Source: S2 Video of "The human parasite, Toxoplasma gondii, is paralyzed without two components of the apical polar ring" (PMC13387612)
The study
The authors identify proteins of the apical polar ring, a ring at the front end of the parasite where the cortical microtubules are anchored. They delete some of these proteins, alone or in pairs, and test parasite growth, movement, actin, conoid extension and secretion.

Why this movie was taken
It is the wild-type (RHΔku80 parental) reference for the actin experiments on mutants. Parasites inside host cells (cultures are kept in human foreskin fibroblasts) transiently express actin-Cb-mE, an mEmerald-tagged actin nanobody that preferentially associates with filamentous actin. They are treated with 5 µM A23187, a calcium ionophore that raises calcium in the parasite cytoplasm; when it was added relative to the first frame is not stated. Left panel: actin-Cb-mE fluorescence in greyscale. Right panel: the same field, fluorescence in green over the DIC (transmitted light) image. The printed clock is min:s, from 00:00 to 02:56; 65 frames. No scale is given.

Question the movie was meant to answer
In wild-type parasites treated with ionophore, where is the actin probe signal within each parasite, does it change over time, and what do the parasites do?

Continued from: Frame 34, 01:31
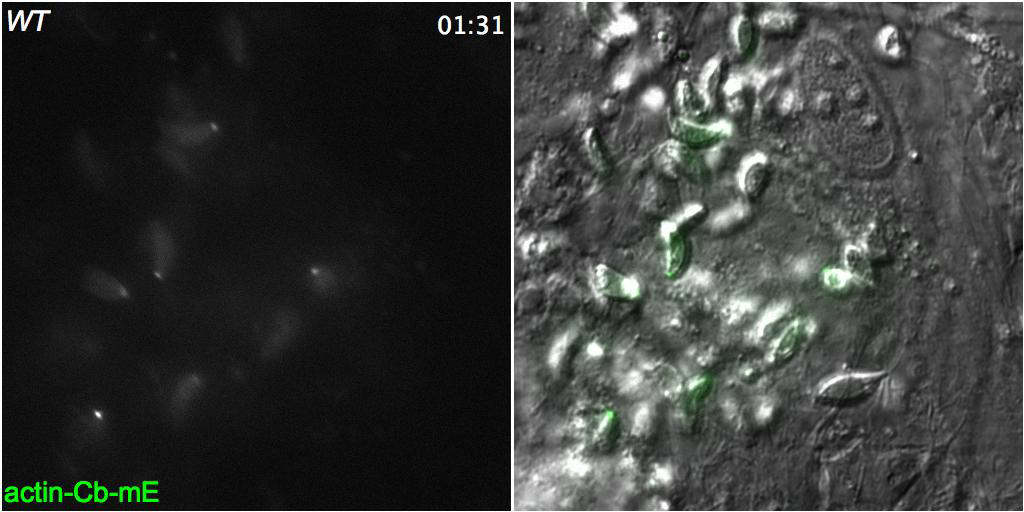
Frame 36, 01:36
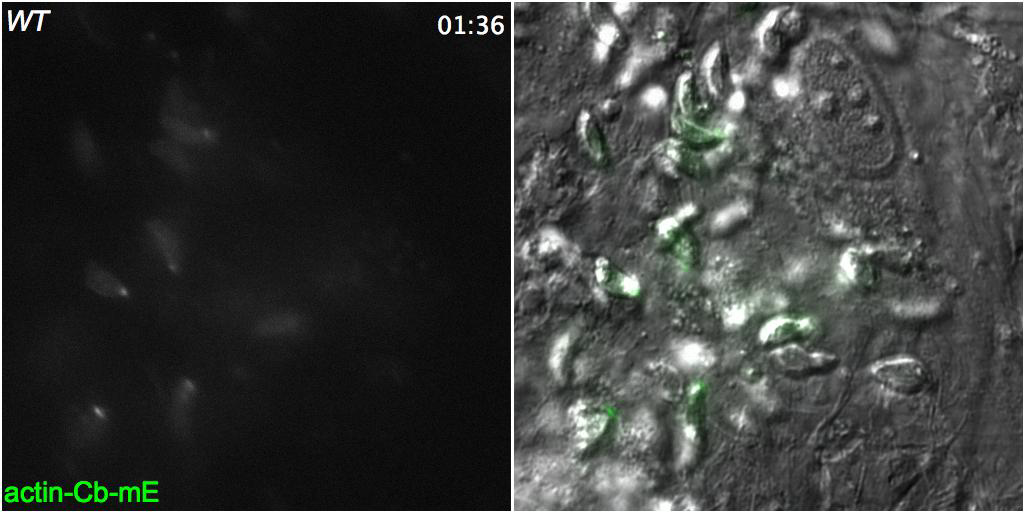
Basal F-actin now diverges among wild-type parasites that have paused: it fades in some and builds in others. The lower partner barely moves; its very bright focus persists at 01:33, then loses about half its strength and stretches into a short streak by 01:36. The cluster member nearest the nucleus also slows, and its focus weakens, as does that of the returning parasite while it pivots. Continued filament turnover with less rearward delivery by myosin fits, and a general change of focus or bleaching does not, because other foci strengthen over the same seconds; individual tilt remains possible.

Between these, a labelled parasite on the vacuole's outer side straightens and extends outward with its inward tip almost fixed, and a focus sharpens there by 01:36. Its stationary neighbour's small spot also strengthens, with no gliding at all. An outward-bulging labelled parasite nearby pivots to a new heading with no focus. Movement and a visible focus are therefore only loosely coupled, as in other work where basal F-actin accumulates even in non-motile parasites (PMC6372287).

Dispersal continues: the labelled parasite beside the nucleus disappears from view, as does the focus-bearing one beyond the cleared centre, after blurring, and an unlabelled parasite glides about half a body length outward.

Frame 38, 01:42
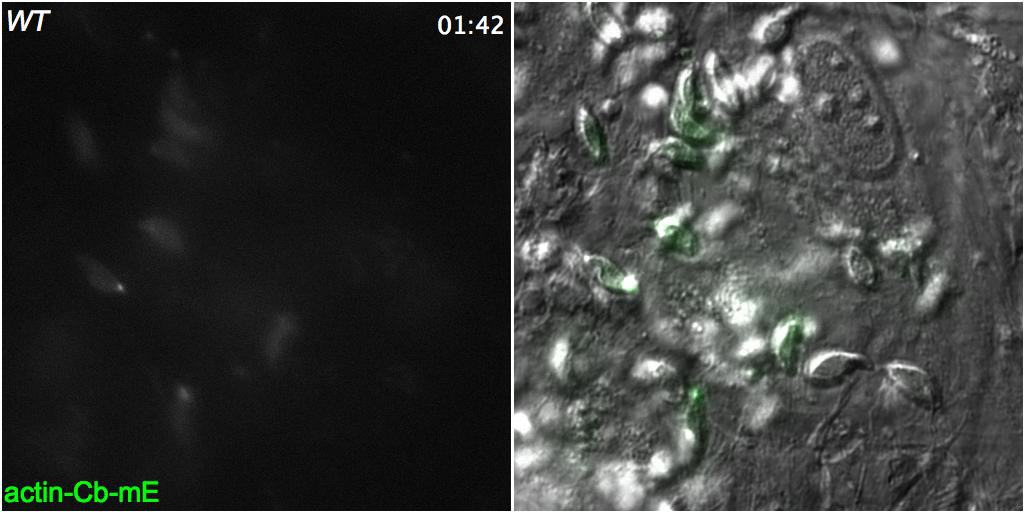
Basal F-actin strengthens in one wild-type parasite, persists in another and disappears from others, so each cell seems to control its accumulation independently. The stationary neighbour of 01:36, the outer-side parasite from here on, becomes more slender and stretches outward with a curved leading end, while its sharp inward-tip focus stays almost fixed and reaches more than twice its strength at 01:28. It may be squeezing through something or held at its rear, with myosin still delivering filaments there. Farther along, the parasite that had straightened is upright and barely moves, and keeps its basal-tip spot throughout, another sign that retention does not require rapid gliding.

The returning parasite nearer the old centre pivots, and its tip focus is gone by 01:39; filament turnover or tilt could explain this. The small spot in the cluster beside the nucleus is lost by 01:42. The lower partner's streak dims, then vanishes with its body, so departure or defocus is likelier than disassembly alone.

A labelled parasite across the cleared centre swings upright without a visible focus, and an unlabelled one slides up to a half body length outward, so motility continues unevenly.

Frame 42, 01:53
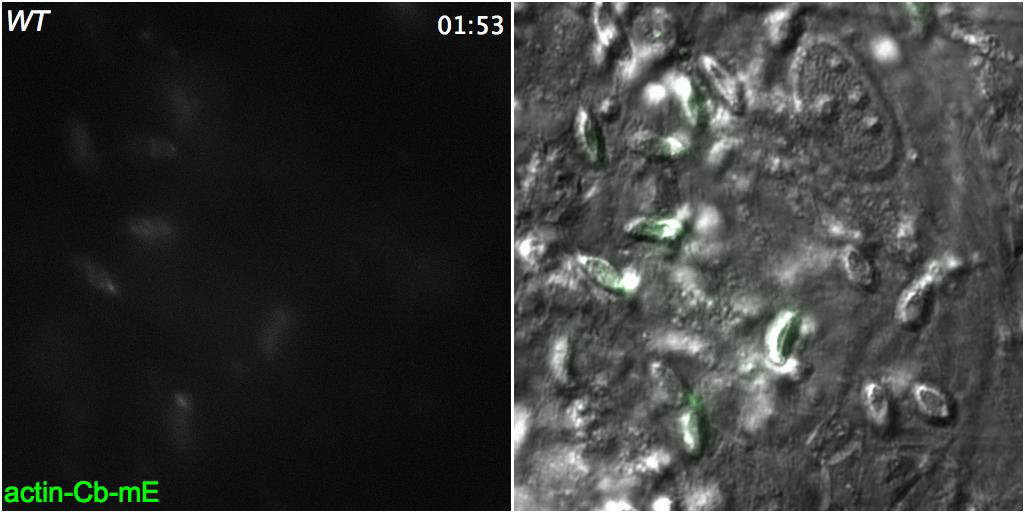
Most labelled wild-type parasites have now paused, and basal F-actin is declining slowly in one while holding in another. The outer-side parasite keeps its place, but its inward-tip focus weakens steadily from 01:44, losing about half its strength and drawn out into a short streak along the rear by 01:53, as the lower partner's did after stopping. Filament turnover with less rearward delivery by myosin would explain this, or tilt; bleaching would not, because the upright parasite's spot hardly dims.

The upright parasite's body looks shorter, probably from tilt. A faint unlabelled parasite touches its basal tip, so a lingering contact may help hold both.

The parasite nearer the old centre pivots outward over several seconds without regaining a clear focus, so slow reorientation need not build one. Near the nucleus, one labelled member of the thinning cluster shows a tip focus only at 01:50, as its body changes tilt, a reminder that foci can pass briefly through the focal plane. Beyond the old centre, an unlabelled parasite slides up beside another by 01:47, and then both stay nearly still, so gliding remains intermittent.

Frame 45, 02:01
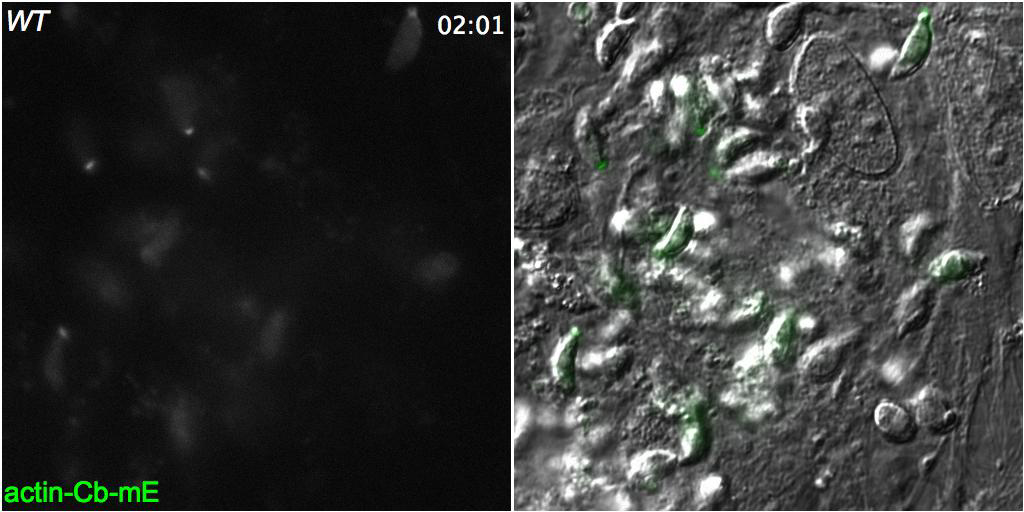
F-actin is still concentrated at the tips of several wild-type parasites two minutes in. The view moves to another depth around 01:58, so these foci are mostly revealed rather than newly built. The labelled parasite on the far left of the group barely moves, yet a sharp tip focus is visible by 02:01. A second focus marks the lower edge of the blurred labelled cluster near the nucleus. A crescent-shaped labelled parasite, only a blur before, carries one at its upper tip. This weakens the decline I described at 01:53, since some foci probably persisted outside the imaged plane; the outer-side and upright parasites are now too blurred to judge.

Some motility continues. Near the nucleus, a second parasite comes to lie beside a curved one between 01:58 and 02:01, with a focus at or near its far tip, as if trailing. Beyond the nucleus, a labelled parasite has a small spot at one tapered tip, but without visible gliding its polarity, and so whether that spot is basal or apical, is unclear.

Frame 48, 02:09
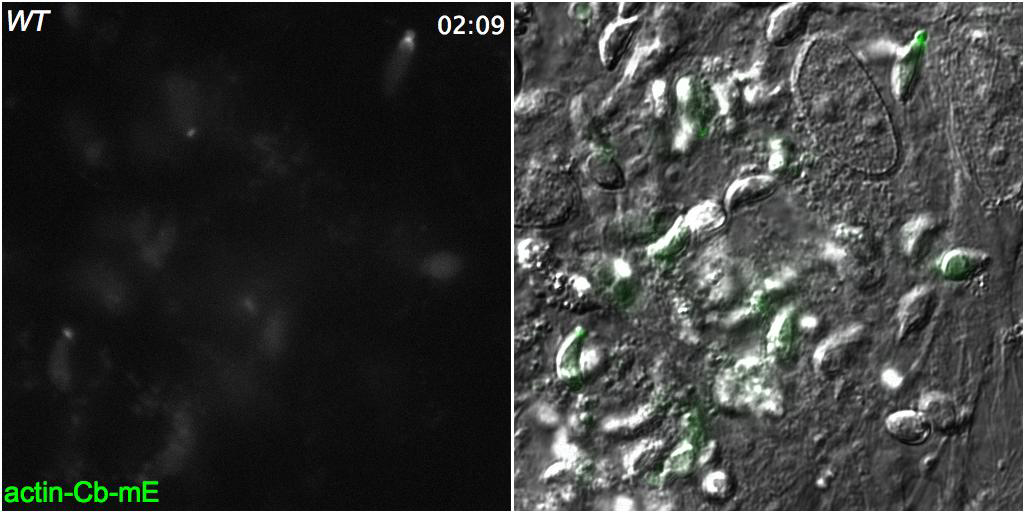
Basal F-actin can now be assigned in the labelled wild-type parasite beyond the nucleus, whose polarity was unclear at 02:01. It advances about two fifths of a body length, half of that by 02:04, and has nearly stopped by 02:09, while the spot at its tapered tip trails and brightens. Myosin sweeping filaments rearward would explain this even at modest speed, though a small change in tilt could add brightness.

The crescent-shaped parasite barely moves but keeps its tip focus, and the spot below the cluster near the nucleus also persists, again showing retention without rapid gliding. The trailing focus of the labelled parasite near the curved one disappears by 02:04 as its body shifts toward the nucleus and blurs, so disassembly cannot be inferred. The far-left focus is lost by 02:06, after an unlabelled parasite comes up against it and settles there; displacement or defocus is likely.

The curved, unlabelled parasite turns, then slides against another that has tilted or glided into view, so motility continues unevenly.

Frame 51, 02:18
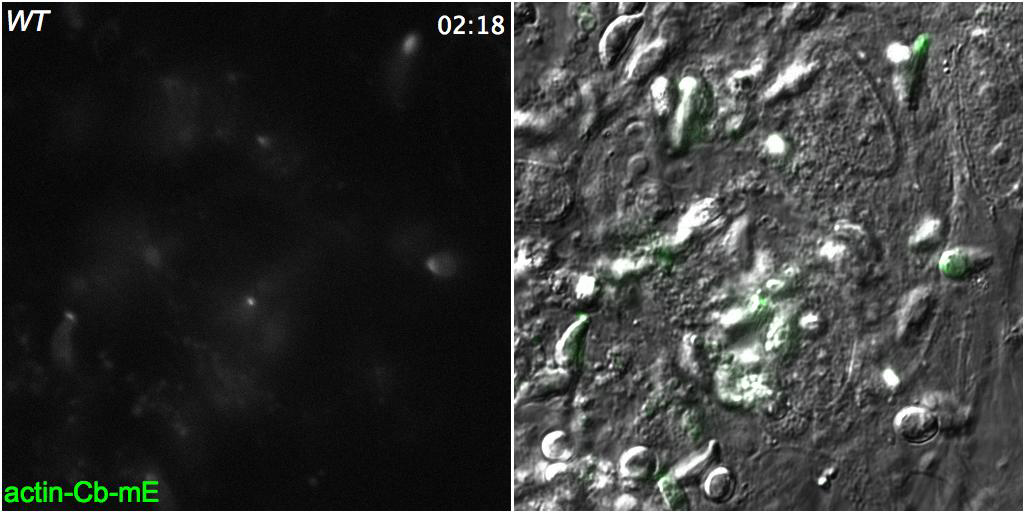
Foci of F-actin persist at the tips of labelled wild-type parasites that barely move. The crescent-shaped parasite straightens almost in place; its tip focus is brightest at 02:12, then dims by 02:18. An unlabelled parasite, in view by 02:15, lies against its opposite end, so contact may be bending it. A central focus, faint at 02:09, sharpens abruptly by 02:12 and then stays put; the focal plane shifts at that moment, so it was probably revealed rather than newly assembled. By contrast, a cap of signal builds over about nine seconds, to 02:18, at the blunt end of the labelled parasite beyond the old centre, which does not glide. Accumulation without movement or a slow tilt could explain it, and its polarity is unclear.

Gliding continues in a few cells: at the group's lower edge, a labelled parasite shows a small tip spot at 02:15, then slides about half a body length away, the spot apparently trailing. Beyond the nucleus, the parasite that advanced earlier has stopped; its basal focus softens but remains.

In the cluster below the nucleus, the earlier spot fades at 02:12 and is lost by 02:15, while another appears beside a body that now looks end-on. Defocus and tilt prevent reading this as filaments moving between cells.

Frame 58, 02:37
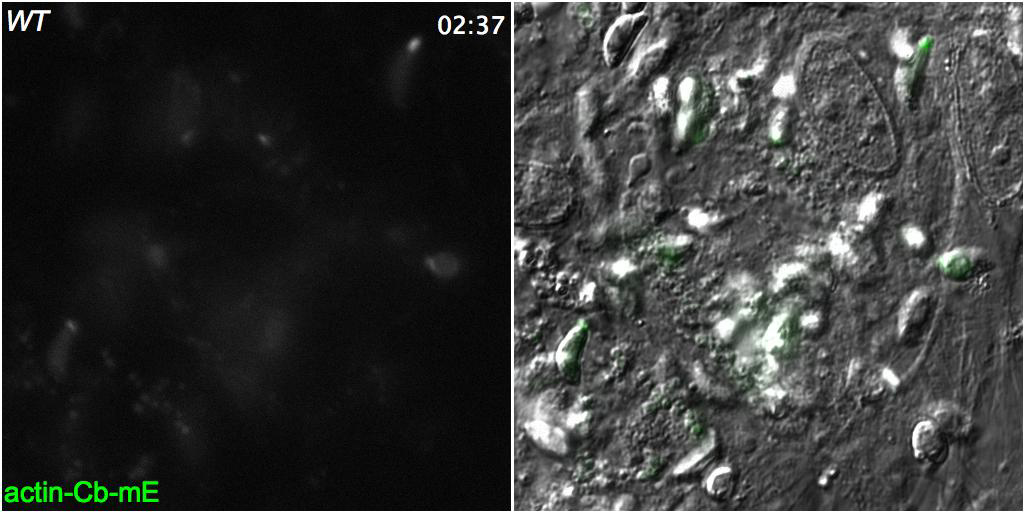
F-actin foci now outlast gliding in several labelled wild-type parasites. The crescent-shaped parasite keeps its tip focus with little movement. The unlabelled parasite at its opposite end leaves by 02:20, yet the body stays gently curved, weakening my suggestion that contact bent it. Beyond the nucleus, the stopped parasite also retains its basal focus, which becomes brighter and more compact by 02:37; a small change in tilt could explain this. Maintenance therefore seems to need little forward movement, perhaps because myosin keeps delivering filaments or their turnover is slow. The cap on the parasite beyond the old centre weakens from about 02:23 without movement, so retention varies between cells.

In the labelled cluster near the nucleus, the spot lost by 02:15 returns at the same tip from about 02:26 without visible gliding, so its loss was probably optical. The central focus disappears by 02:20 as bodies around it rearrange, so displacement or defocus is likelier than disassembly alone.

Gliding persists mainly in unlabelled parasites. One crosses the nuclear region and meets the stopped labelled parasite by 02:29. At the lower edge, a coiled parasite opens into a crescent by 02:23, consistent with circular gliding, and the labelled parasite there has left by 02:26. Beside the nucleus, a longer body now carries the other persistent focus at one end, making its tip location clearer, though not its polarity.

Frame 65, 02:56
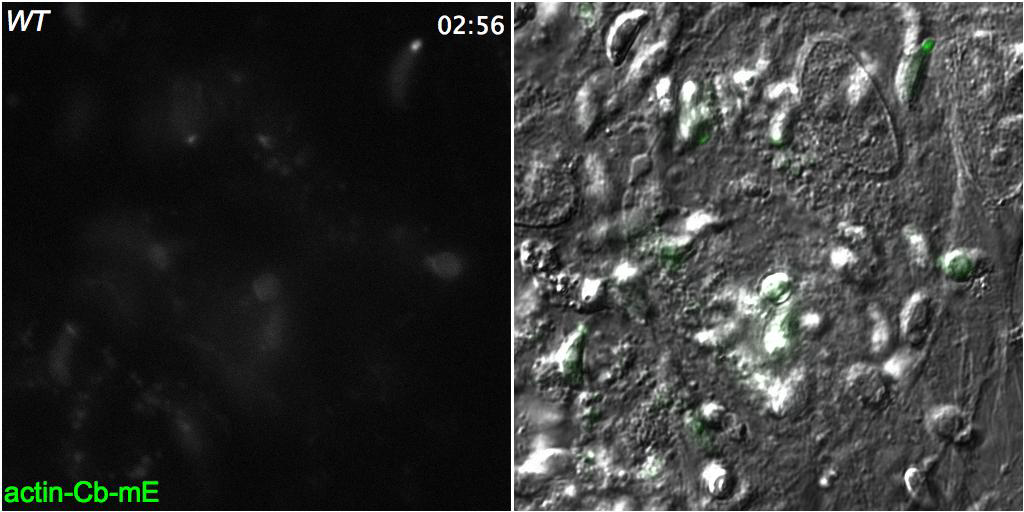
Labelled wild-type parasites still hold F-actin at one tip as the movie ends, although most have stopped gliding. Beyond the nucleus, the stopped parasite keeps a compact basal focus as bright as when it was gliding, while an unlabelled neighbour shifts around that tip. The crescent-shaped parasite also stays in place, but its tip focus weakens and stretches from about 02:45, and the cap on the parasite beyond the old centre has almost faded. Continued turnover with weak rearward delivery could explain this, or tilt; general bleaching is unlikely, because of two small foci near the nucleus one holds and the other brightens.

Not every labelled cell shows a focus: a rounded body comes into view in the central cluster at 02:45 with only diffuse probe. It is probably seen end-on, so a basal accumulation could lie above or below the plane.

Motility continues mainly in unlabelled parasites: one crosses onto the nuclear region by 02:45, and a coiled one extends and slides outward. Overall, activation replaces a shared central actin network with individual tip foci, basal wherever gliding reveals polarity; these often build within seconds but can form, persist or fade without movement.

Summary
Wild-type tachyzoites begin in a rosette, their basal ends joined through an F-actin-rich centre (00:00, sharpest at 00:19). From other work, ionophore-raised calcium triggers microneme secretion, conoid extension and gliding, in which apically nucleated actin filaments are carried rearward by myosin. Here the central network fades from about 00:22 and is largely gone by 00:30; a ring and compact foci then build at the centre, at least sixfold by 00:52, before the labelled parasites move. Vacuoles break open one after another: a dim neighbour by 00:38–00:41, a second by 00:46–00:49, then the labelled rosette at 00:55–00:57. The shared foci give way to puncta on individual parasites. From 01:03 to 01:31 parasites glide in bursts, and those with a visible focus carry it at the trailing, basal tip; it often brightens within about three seconds, probably by rearward delivery. Afterwards many labelled parasites slow or leave the plane. Some foci fade, others strengthen or persist at one tip to 02:56, while gliding continues mainly in unlabelled parasites.

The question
The movie answers this partly, and well for location. The probe first marks a shared central network over diffuse cell-body signal (00:00, 00:19), then concentrates in foci at individual tips. These are basal wherever gliding reveals polarity (01:11, 01:22–01:31, 02:01–02:09). I saw no clear apical accumulation; in the companion movies of both mutants, bright foci appear at outward-facing, presumably apical tips of still-packed parasites, so one of that strength should have been visible here, though a weak one could be missed. The parasites activate, disperse, glide intermittently and leave the original vacuole (00:55 onward). Timing is less certain: focus changes and tilt confound the appearance and loss of single foci, ionophore addition is undated, and essentially one labelled vacuole is followed. Bleaching matters less, since some foci hold or brighten while others fade. Rearward flow itself is not resolved, nor is every focus assignable.

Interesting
1. Central actin starts to reorganise about 30 seconds before the labelled rosette opens (00:22–00:55), apparently in two steps: the network fades, then compact foci build. The second step looks more like basal accumulation than simple collapse. Other work describes both network collapse before motility (PMC5375643) and basal F-actin appearing before movement (PMC6372287). I am fairly sure of the order, less of the cause. Fast volumetric imaging with a calcium reporter and a basal marker, with and without myosin A, would separate them.

2. Basal foci are uncoupled from speed. One more than doubled in a parasite that was not gliding (01:28–01:42), another stayed bright after its owner stopped (02:09–02:56), and some moving parasites show none. Basal accumulation is known in non-motile parasites (PMC6372287), so filaments may be delivered without productive adhesion. I am fairly sure of persistence, less of growth and absence because of tilt and focus. Three-dimensional tracking, with photobleaching of foci in paused and gliding parasites, would measure turnover.

3. The host nucleus becomes sharply outlined from 00:44–00:46, before the labelled rosette opens and while nearby cytoplasm keeps its contrast. In the companion wild-type permeabilisation movie, the host nucleus sharpens as the impermeant dye DAPI enters, within seconds of parasite dispersal, while neighbouring cells stay unstained. Host permeabilisation is therefore likely here, but no dye was present to report it, and its cause, escape or secreted perforin-like protein, is open. The same dye with the actin probe, including PLP1-deficient parasites, would test it.

